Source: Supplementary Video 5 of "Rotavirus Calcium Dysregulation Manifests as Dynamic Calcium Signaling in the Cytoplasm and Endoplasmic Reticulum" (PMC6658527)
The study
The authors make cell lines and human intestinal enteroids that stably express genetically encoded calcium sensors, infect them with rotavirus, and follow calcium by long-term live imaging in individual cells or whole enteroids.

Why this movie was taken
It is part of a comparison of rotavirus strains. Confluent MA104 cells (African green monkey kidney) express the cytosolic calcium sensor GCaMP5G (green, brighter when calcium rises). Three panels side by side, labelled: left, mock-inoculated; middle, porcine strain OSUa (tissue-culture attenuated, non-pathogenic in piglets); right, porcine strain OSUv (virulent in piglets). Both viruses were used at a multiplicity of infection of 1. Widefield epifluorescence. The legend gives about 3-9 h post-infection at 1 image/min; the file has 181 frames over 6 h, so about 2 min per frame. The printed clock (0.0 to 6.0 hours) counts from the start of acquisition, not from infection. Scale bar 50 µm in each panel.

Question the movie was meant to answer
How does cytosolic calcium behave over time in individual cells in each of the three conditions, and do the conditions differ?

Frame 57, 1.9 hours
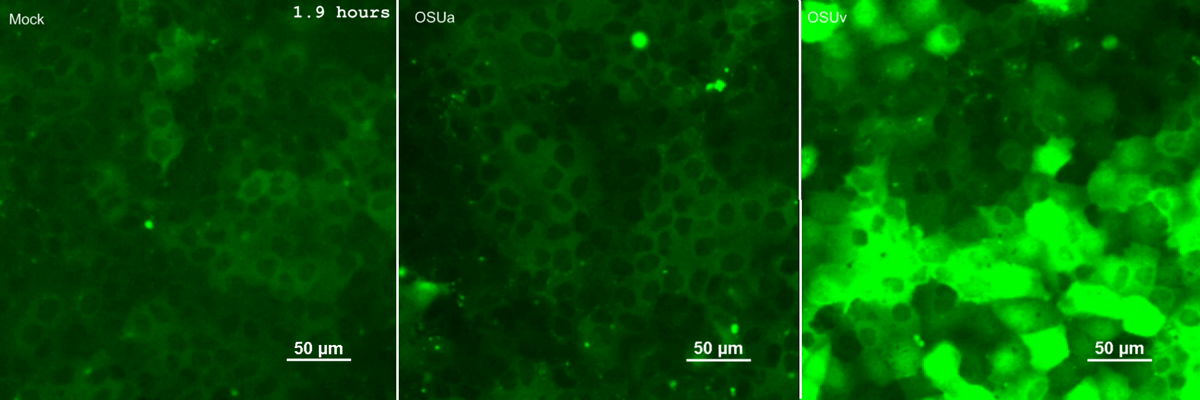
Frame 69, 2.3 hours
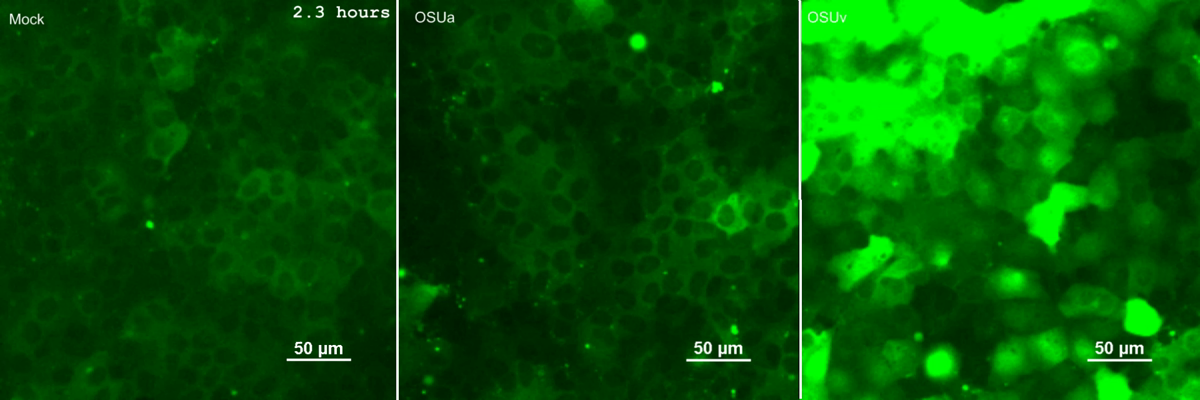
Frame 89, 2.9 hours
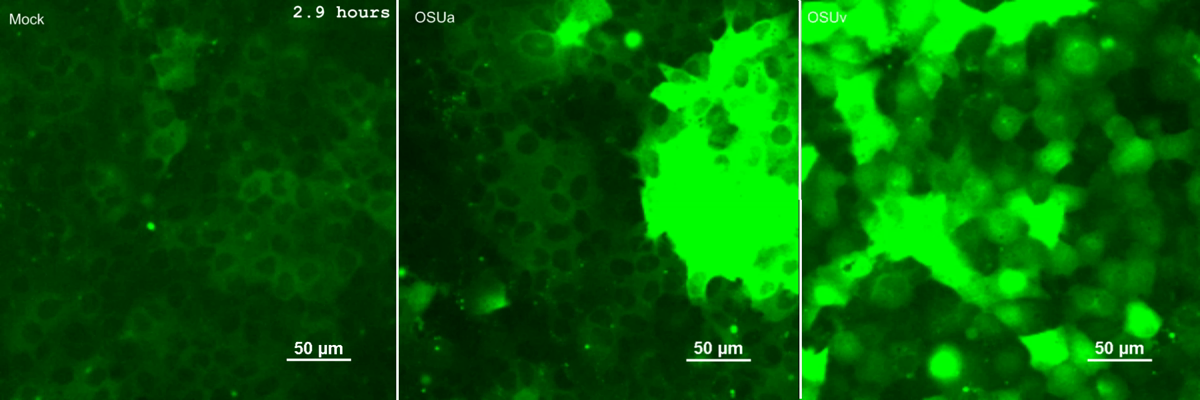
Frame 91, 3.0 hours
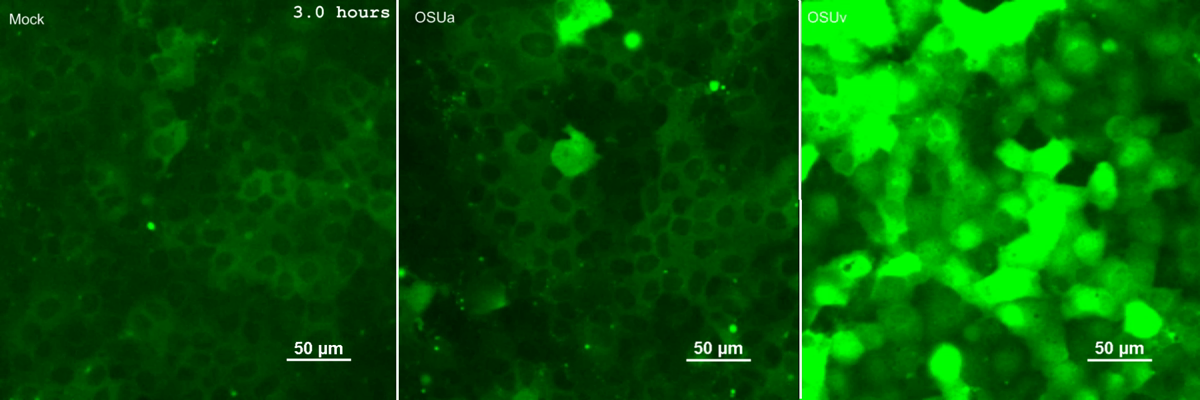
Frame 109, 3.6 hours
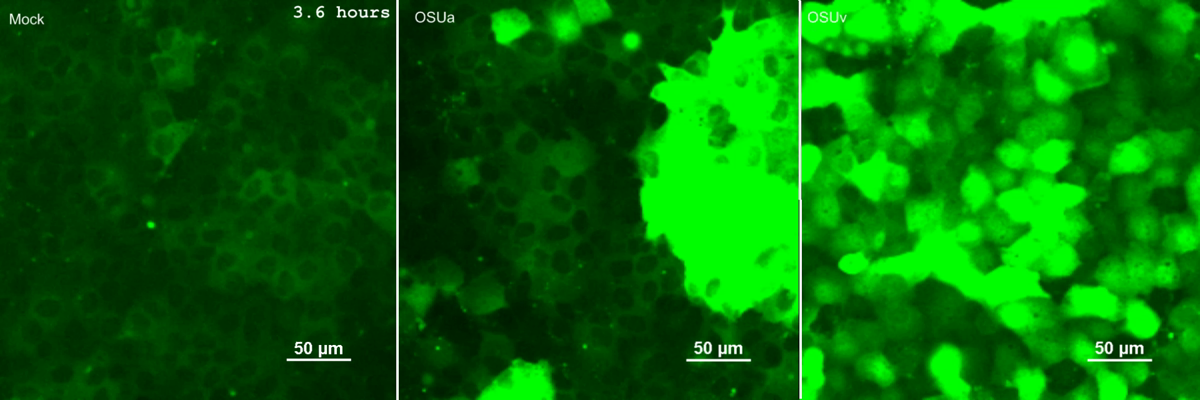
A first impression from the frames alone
Two cell classes: surge responders keep dark nuclei, persistently bright cells become smooth with no nuclear outline. Cells caught in surges can approach saturation yet many still exclude sensor from the nucleus (1.1-1.4 h in OSUv, 2.4 and 4.1 h in OSUa). From about 1.4 h a separate set in OSUv looks evenly filled even at moderate brightness, and these tend to stay bright between surges. A few similar cells appear in OSUa after about 4 h, so this may be a stage of infection rather than a strain trait. In neurons, nuclear filling by GCaMP is a known sign of compromised cells. Inference: loss of nuclear exclusion might mark infected cells without a viral label and separate them from bystanders. Rounding and out-of-focus light could mimic it.

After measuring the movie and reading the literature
Rotavirus-infected cells lose the sensor's dark nucleus
Under rotavirus, many monkey cells gradually lose the dark nucleus normally seen with a cytoplasmic calcium sensor, whereas cells lit up early by a passing calcium surge mostly keep it; whether the sensor really enters the nucleus, and whether the virus itself is the cause, was not tested.

Two tests that the idea needs could not be run: confocal sections with a nuclear marker and inert protein, and antigen staining of this very field. What follows is a widefield appearance, one field per condition.

The sensor normally leaves the nucleus as a dark hole. Following nuclei visible at the start, and leaving out clipped pixels, the hole was lost persistently in 37 of 68 OSUv, 16 of 108 OSUa and 4 of 67 mock cells. These are upper counts: of 15 OSUa events viewed, about half are convincing and at least 3 are tracking losses; OSUv events were not individually checked. Brightness does not explain it: at matched ring brightness OSUv contrast fell from 0.98 to 0.07, and in OSUa at frames 101-140 moderately bright cell-frames had a median of 0.02 while brighter ones had 1.28. The latter sets may share cells, and 20-36% of points in them go the other way. Focus, drift and bleaching are unlikely. The first reader's two classes are mostly successive states, and OSUa conversion starts by about 2.6-3.6 h.

The link to infection is mixed. For: in the reporter movie red objects were smoother than matched red-negative areas in 12 of 13 (frame 165) and 15 of 18 (frame 180), with 9 of 10 in a second panel; antigen correlates weakly in Video 2 MOI 1 and Video 3 (rho about 0.18). Against: 5 of 7 at frame 80 (p=0.375), some reporter pixel bins equal or reversed, infected-panel baseline N/C no higher than mock, and MOI 0.1 antigen-positive cells not raised; MOI 10 not significant; onset-aligned tracking almost null; some antigen-positive cells keep dark nuclei. It is not a reliable infection label.

Mechanism is untested. Flat, sharp-edged OSUa cells beside crisp neighbours favour sensor entry, and there the ring had scarcely brightened beforehand (1.03x). In OSUv calcium rose first and cells round up, so shape or damage may dominate.

Source text by keyword, Figs 1, 3 and 4 and the supplement do not report it. The nearest opened paper describes GCaMP filling nuclei of damaged neurons over weeks; what remains new is its appearance within hours under rotavirus. A rotavirus wave paper has no mention of nuclei. In a limited search I found no rotavirus report: a new case of a known kind, of moderate interest, decided by one confocal experiment.

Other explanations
1. Thickening, rounding or out-of-focus cytoplasm over the nucleus, no sensor entry. For: widefield; rounding and blebbing seen in OSUv. Against: flat sharp OSUa cells with no nuclear trace. Not excluded; about 0.4 as main factor overall, higher in late OSUv.
2. Sustained calcium or cell damage, not a specific viral act (sensor movement with calmodulin, calpain on pores or sensor). For: OSUv ring already 1.45-1.85x baseline before conversion; filled GCaMP cells in damaged neurons. Against: OSUa ring 1.0-1.03x until five frames before, 1.16x at conversion. Mechanism untested; can coexist with the best reading.
3. Saturation/display clipping. Rejected: clipped cell-frames excluded, dim cells show it.
4. Field focus or bleaching. Largely rejected: neighbours crisp, drift <1 px, mock stable.
5. Tracking loss as nuclei move. Real part of the counts: mock 4/67, at least 3/15 OSUa events; in OSUv, where cells move most, unmeasured.
6. Red/green overlap or chroma compression in Video 4. Possible in part; no red label in the main movie.

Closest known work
Nearest opened: PMC5904127 (passages read): GCaMP moves from nuclear-excluded (N/C 0.29) to filled (0.99) over three weeks in neurons and correlates with damage. Same: sensor family and filled look. Left as new: hours, epithelial cells, rotavirus, contrast with surge responders.
PMC11232372 (passages read): calcium-loaded 'GCaMP-filled' injured neurons, reduced by calpain inhibition; no virus.
PMC10790754 (opened by keyword): rotavirus calcium waves in MA104-GCaMP6s cells; no match for nuclear/nucleus/nuclei. Covers waves into uninfected cells only.
Not opened, search openings only: PMC13278737 (enterovirus D68 proteases disrupt the nuclear pore); PMC5206745 (calpain cleaves nucleoporins); PMC7891116, PMC11740935, PMC11854656 (rotavirus signalling and spread).

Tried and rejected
- First Video 2 metric (wide ring): neighbours mixed in, results inconsistent (MOI 1 rho 0.14; MOI 10 -0.02; MOI 0.1 -0.09); replaced by a narrow ring.
- Video 2 mock dN/dC (0.14, n=12) not used as a control: too few real calcium events.
- Fixed-position tracking in Video 4: mock itself falls to 0.70, so uninformative.
- Dip test in the main movie: does not separate conditions.
- mRuby as a volume control: not attempted, nuclei about 5 px and red chroma-subsampled.
- Video 1 viewed, not quantified.

